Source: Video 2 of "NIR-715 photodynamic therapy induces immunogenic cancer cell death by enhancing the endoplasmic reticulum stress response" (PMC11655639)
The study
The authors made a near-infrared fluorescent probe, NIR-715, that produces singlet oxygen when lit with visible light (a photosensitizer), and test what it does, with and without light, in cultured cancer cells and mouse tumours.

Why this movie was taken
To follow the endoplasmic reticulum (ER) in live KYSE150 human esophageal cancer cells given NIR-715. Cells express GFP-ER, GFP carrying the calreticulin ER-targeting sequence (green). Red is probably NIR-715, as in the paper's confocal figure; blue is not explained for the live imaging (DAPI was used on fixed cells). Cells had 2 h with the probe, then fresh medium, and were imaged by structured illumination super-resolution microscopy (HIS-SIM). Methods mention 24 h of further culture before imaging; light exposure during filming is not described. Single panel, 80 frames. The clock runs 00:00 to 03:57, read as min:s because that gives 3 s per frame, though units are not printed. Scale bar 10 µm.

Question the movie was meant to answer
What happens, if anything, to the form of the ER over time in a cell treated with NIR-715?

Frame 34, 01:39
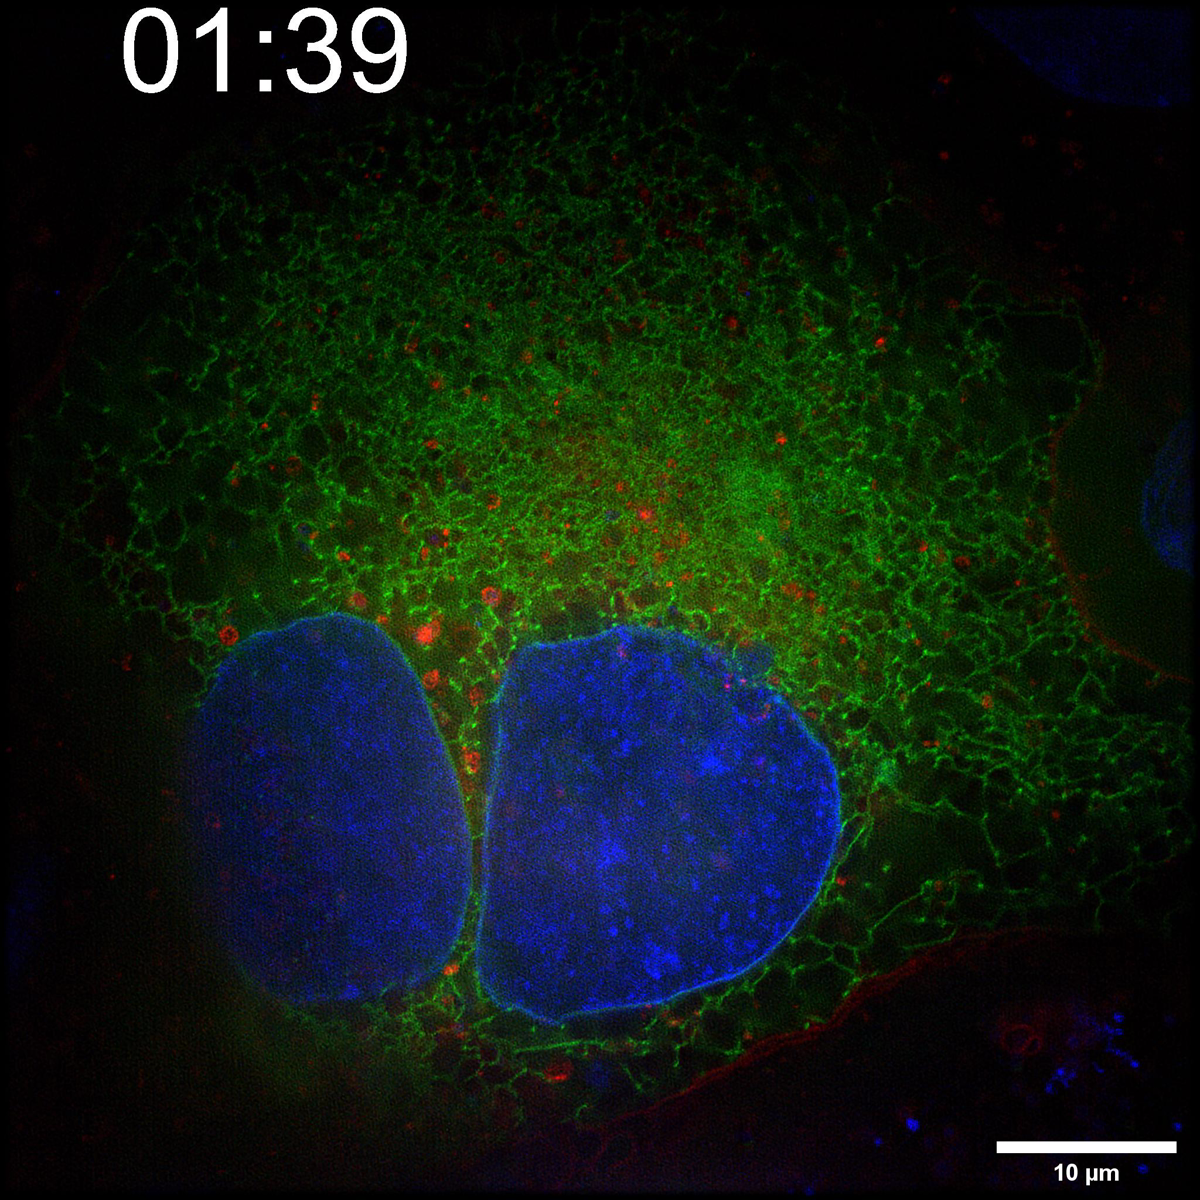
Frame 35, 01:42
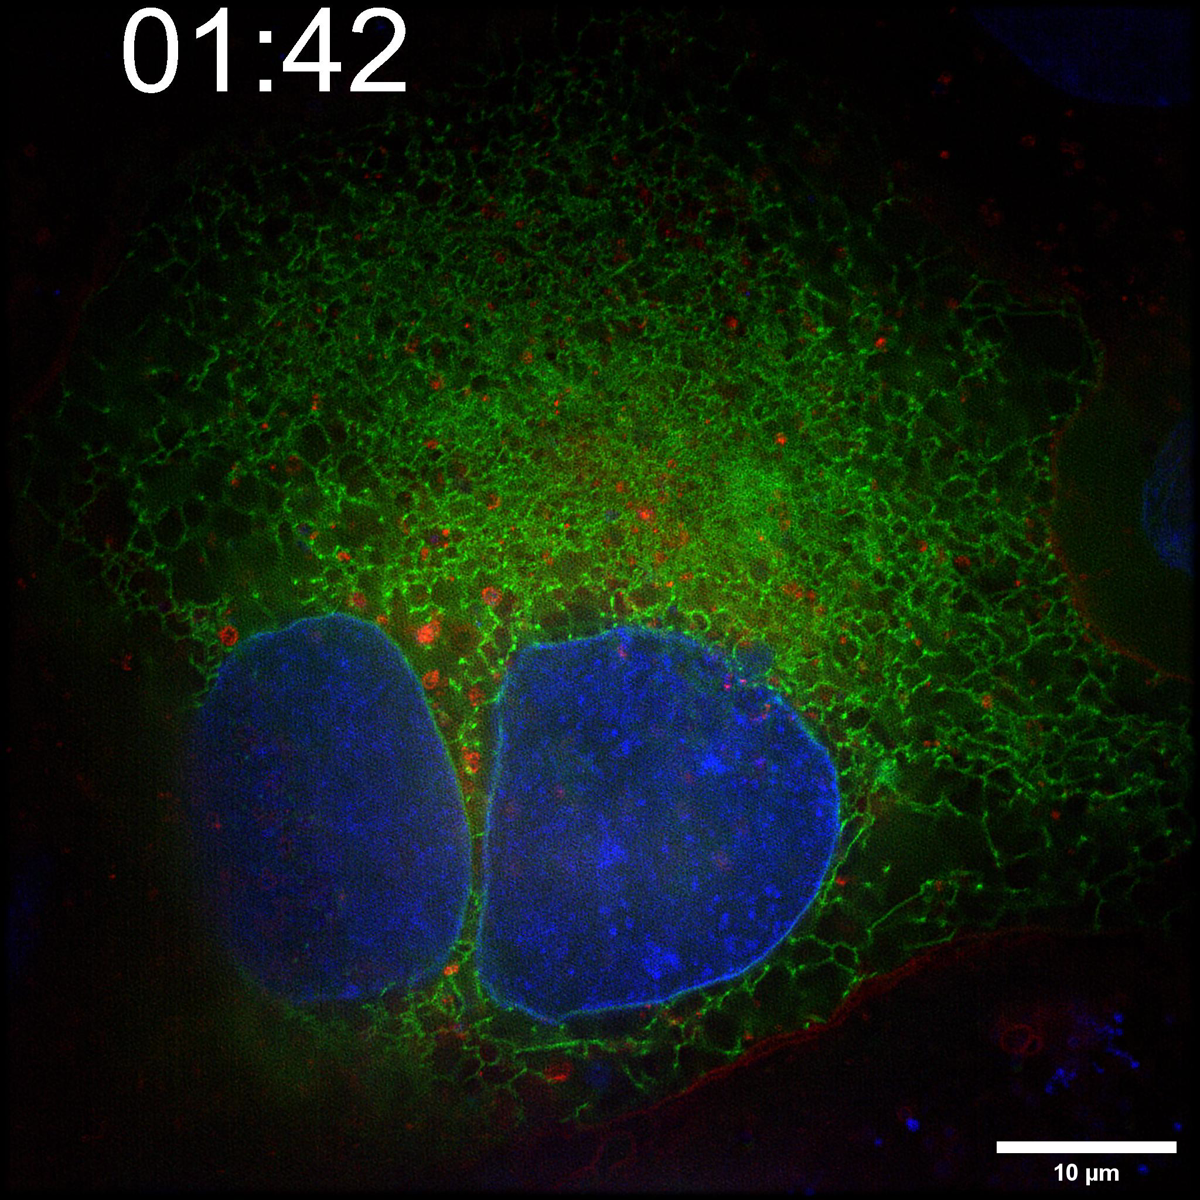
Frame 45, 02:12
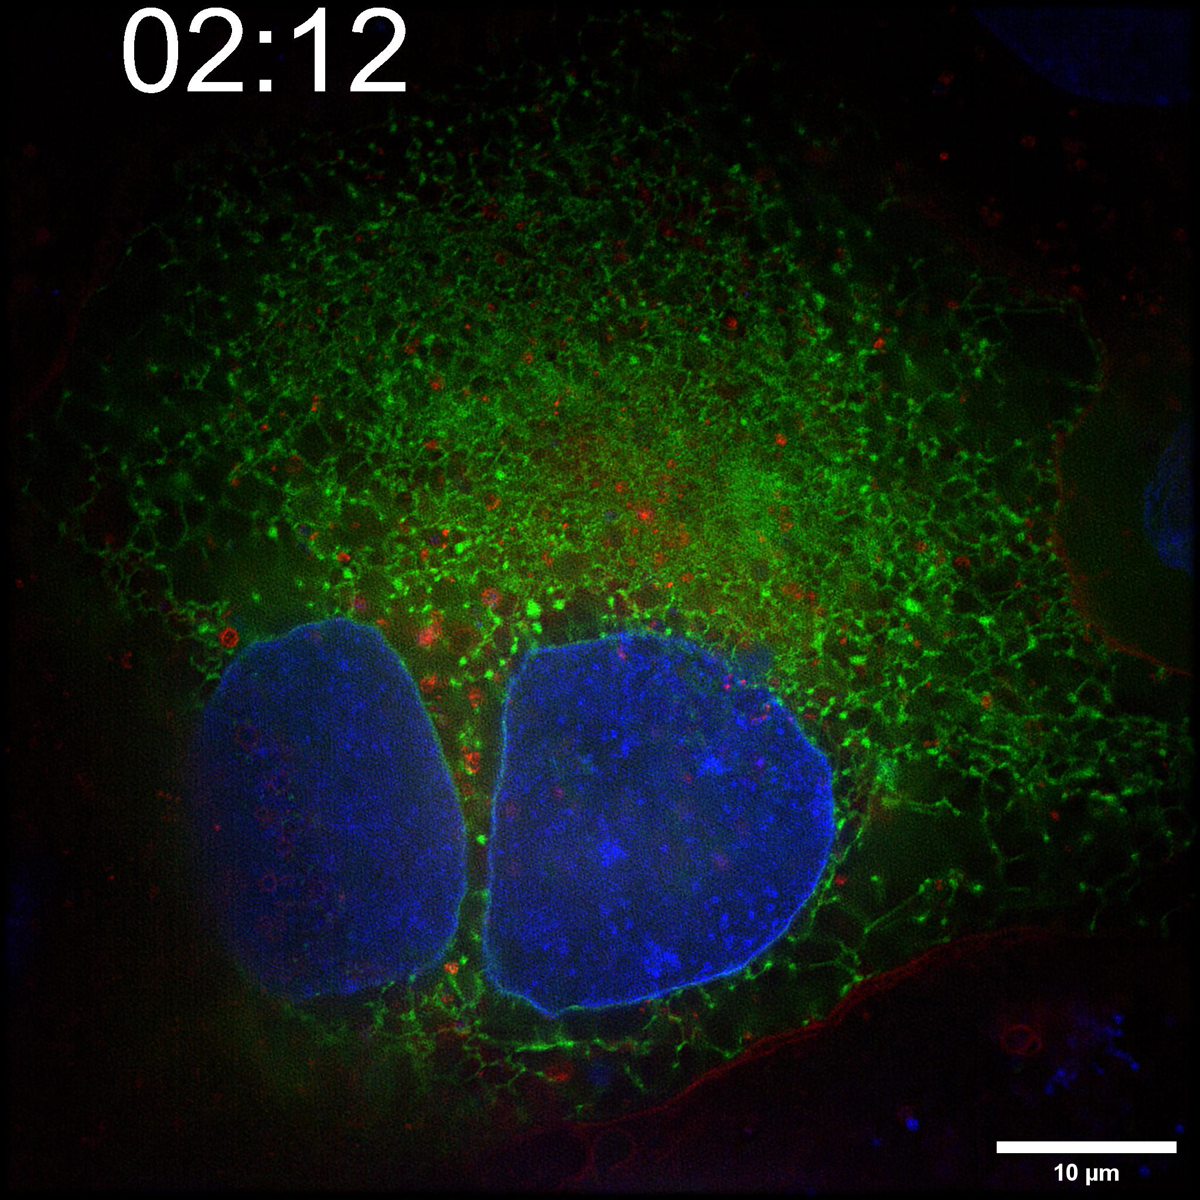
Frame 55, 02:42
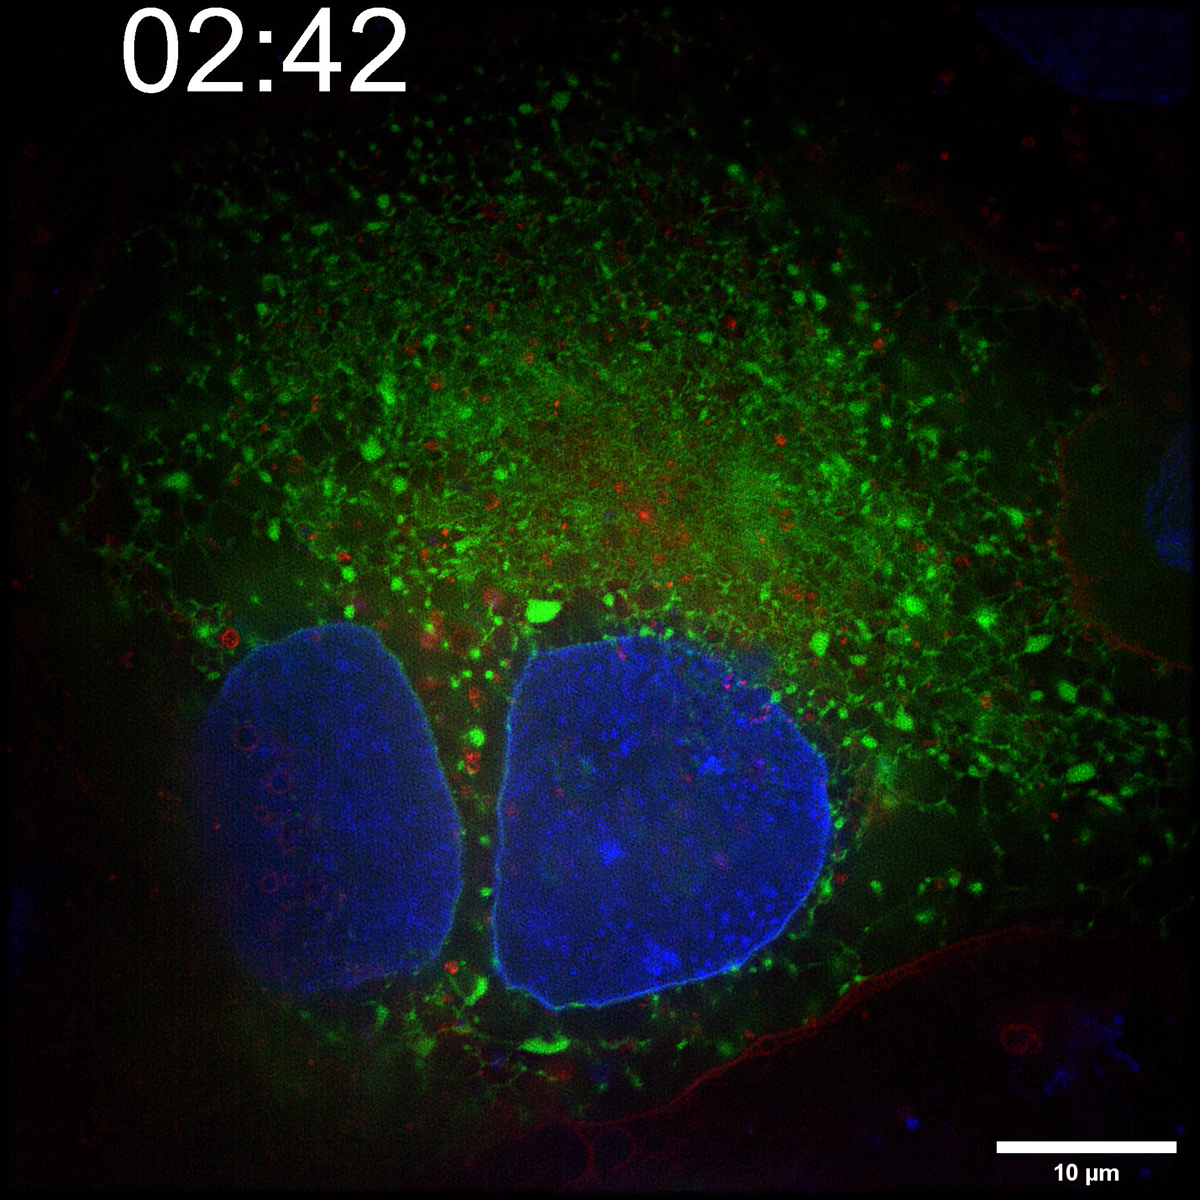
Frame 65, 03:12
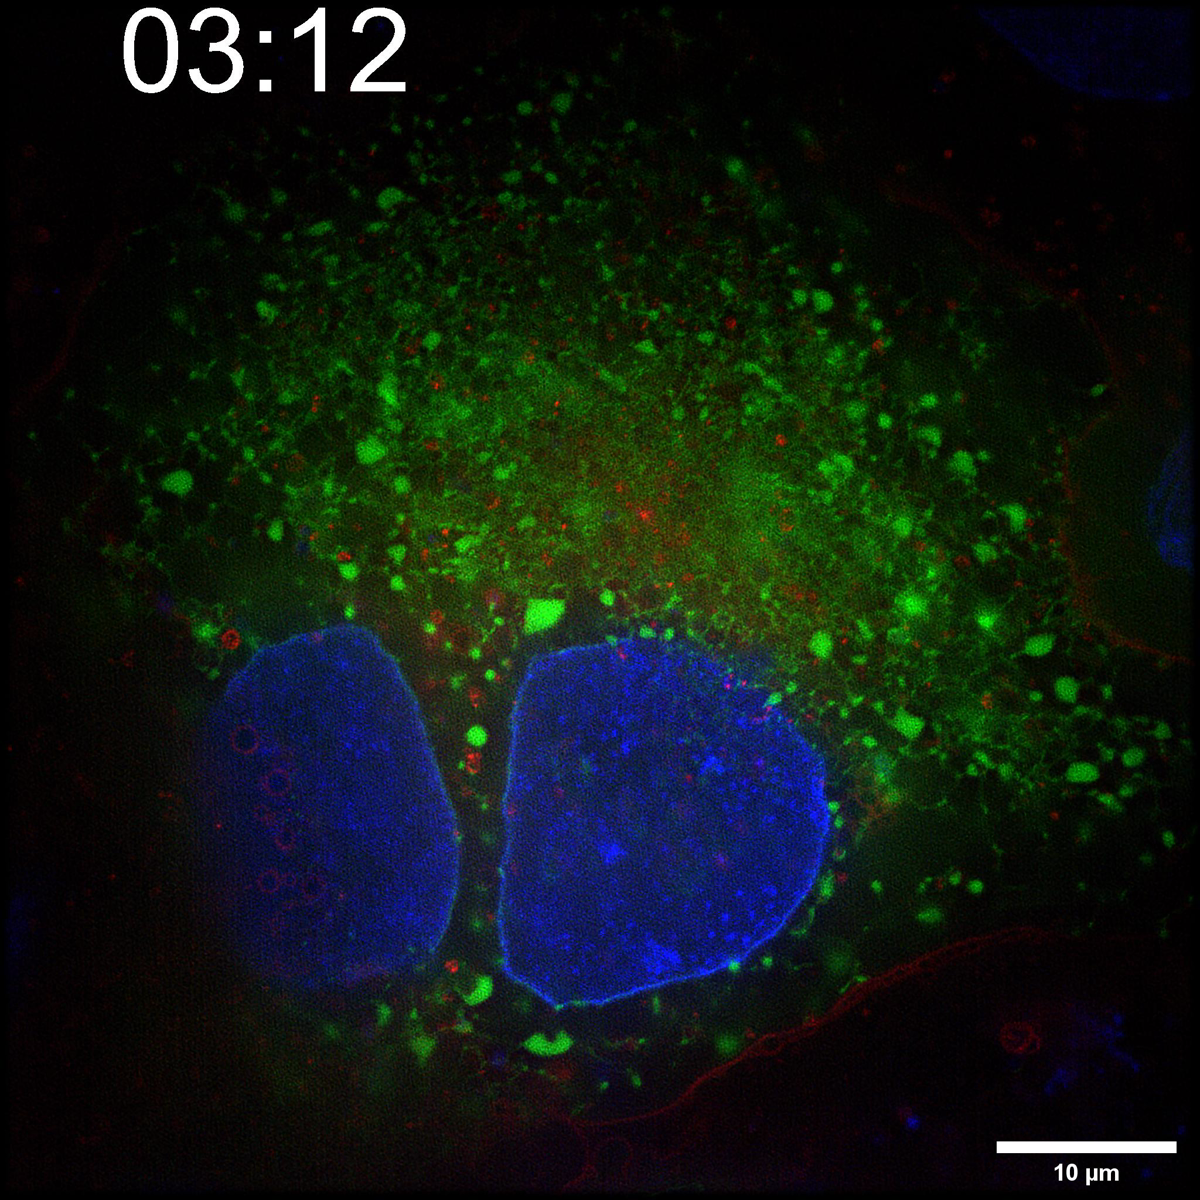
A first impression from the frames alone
ER tubules pearl into beads, then become rounded swellings, after a lag of over 100 s. Seen: tubules stay connected with at most slight beading until about 01:42. Beads then appear at junctions and along strands within roughly 15 s, polygons vanish by about 03:12, and most swellings grow in place. Known: tubes under raised membrane tension or with lost curvature support can pearl, and ER can fragment after calcium or osmotic stress. Inference: a lag followed by spreading beading suggests a threshold in tension, shaping-protein oxidation, calcium or water balance rather than steady decay.

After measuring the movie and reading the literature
Cell's inner membrane network swells into scattered balloons
In one filmed cancer cell loaded with a light-activated dye, the fine tubes of the endoplasmic reticulum turn within about two minutes into round sacs that appear to hold more volume than the visible tubes did, while both nuclei of that cell shrink.

The tests that would settle the cause cannot be run on these files: there is no live probe-free cell, dose series, calcium or tension reporter, or z-stack. Everything about the ER comes from one cell.

What is seen is clear. A web of fine tubes gains bright beads and thickenings near two minutes and ends as round sacs up to about 2.5 um wide. A brightness-independent bead index rises from 0.154 to 0.273, more than added noise produces.

The first reader's clock needs correcting. The display was rescaled at frames 35 and 66, almost exactly the quoted start and end. Frames 1-34 alone bend at 91.5 s (range 73-94.5 s), and the index takes until about two minutes to reach half its rise. The change is delayed and accelerating, less abrupt than described. Junction preference was found in 0 of 9 tests, though the test is weak, and directional spread is not supported. Most sacs grow nearly in place, but 32 of 87 had a detected merger.

Pearling alone rearranges membrane without adding content. In 4 of 4 edge regions the traced tubes could supply roughly the membrane area of the sacs, but at 50 nm radius hold 0.7-2.2 um3, against 6.2-25.5 um3 for spherical or 2.7-12.5 um3 for flattened sacs. The detector's pre-swelling baseline is only 0.8-1.8 um3. This favours fluid entering the ER. It is not proof: with 70 nm tubes, flattened sacs and the baseline removed, the excess holds in 3 of 4 regions, one barely, and ER outside the plane is unseen.

Both nuclei end smaller. The right one starts before the ER change in 9 of 9 analysis settings; the left gives breaks from 58 to 110 s, so no general order can be claimed. In Video 3, 2 of 3 measured nuclei shrink. A whole-cell loss of ion and water balance is a plausible, untested link. Red probe puncta do not overlie the ER, although swellings are marginally nearer them than ER at large.

The paper prints five frames of this movie in Fig. 4D and calls the effect disrupted ER morphology; fixed light-only and probe-only cells look intact. I found no description of the sequence, volume or nuclear shrinkage there. The nearest opened result is rapid ER fragmentation in neurons; toxin and hypotonic ER vacuoles are also known. This is a new case of a known kind.

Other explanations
1. Volume-conserving pearling (tension or lost curvature support), fed partly by out-of-plane ER: fits early beads and membrane area; against it, the volume excess in 4 of 4 regions at 50 nm. About 20% as the whole cause; not excluded as the first step. No tension test possible.
2. Calcium-driven ER fission without net swelling (neurons, 1-10 min, PMC2668765): fits speed and stationary vesicles; no calcium data. About 15%; calcium could also lie upstream of swelling.
3. Local damage at bright probe deposits: red-green fine-structure correlation is negative (-0.10 versus -0.01 shifted); swellings are 0.75 um from red puncta versus 0.84 um for ER at large, slightly nearer, untested for significance. About 5%; diffuse probe in ER membrane cannot be excluded.
4. Focus, bleaching or rescaling artefact: explains the apparent sharp onset, not the sacs. About 2%.
SEPARATE QUESTION, trigger: ordinary SIM/GFP phototoxicity without the probe is possible (about 20%). Fixed light-only cells in Fig. 4C look intact, but under another light dose. A dose threshold cannot be told from clock time in one movie.

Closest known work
Nearest opened: PMC2668765 (passages): glutamate, NMDA or ionomycin breaks neuronal ER into largely stationary vesicles in 1-10 min. Same: fast, cell-wide, stationary vesicles. Differs: neurons, receptor/calcium trigger, FRAP for continuity, no light, no volume budget found in the passages.
PMC6669444 (opened, passages): a pore-forming toxin causes ER vacuolation alongside membrane-integrity loss. Same: ER vacuoles after membrane injury. Differs: toxin, ER shown by fixed staining/EM.
PMC11069511 (opened, passages): hypotonic medium gives giant ER vesicles in Cos7. Same: osmotic rounding of ER. Differs: imposed hypotonicity, swollen cells, vesicles 3 um and above.
PMC7705227 (opened, passages): singlet oxygen made in the ER and elsewhere kills cells; no ER shape found in passages read.
Not opened, abstract only: PMC5705721 (tubule radius 44 nm), PMC7873879 and PMC11546839 (paraptosis, ER dilation).
Left as new: the photosensitiser setting, the timed sequence and rough volume budget in one cell, with concurrent nuclear shrinkage.

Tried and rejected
Junction preference: 0 of 9 tests, and the control frames also give spots. Directional spread: region breaks overlap. Swellings seeded at red puncta: 0.75 versus 0.84 um, untested, too small to claim. ER motility arrest before beading: the fall at frames 13-19 reverses. Nuclear lead as a general order: clear in 1 of 2 nuclei only, so narrowed. Volume excess under every assumption: fails in 1 of 4 regions in the harshest case. Otsu nuclear areas: masks merged before frame 41, replaced. Duplicate frames: none.

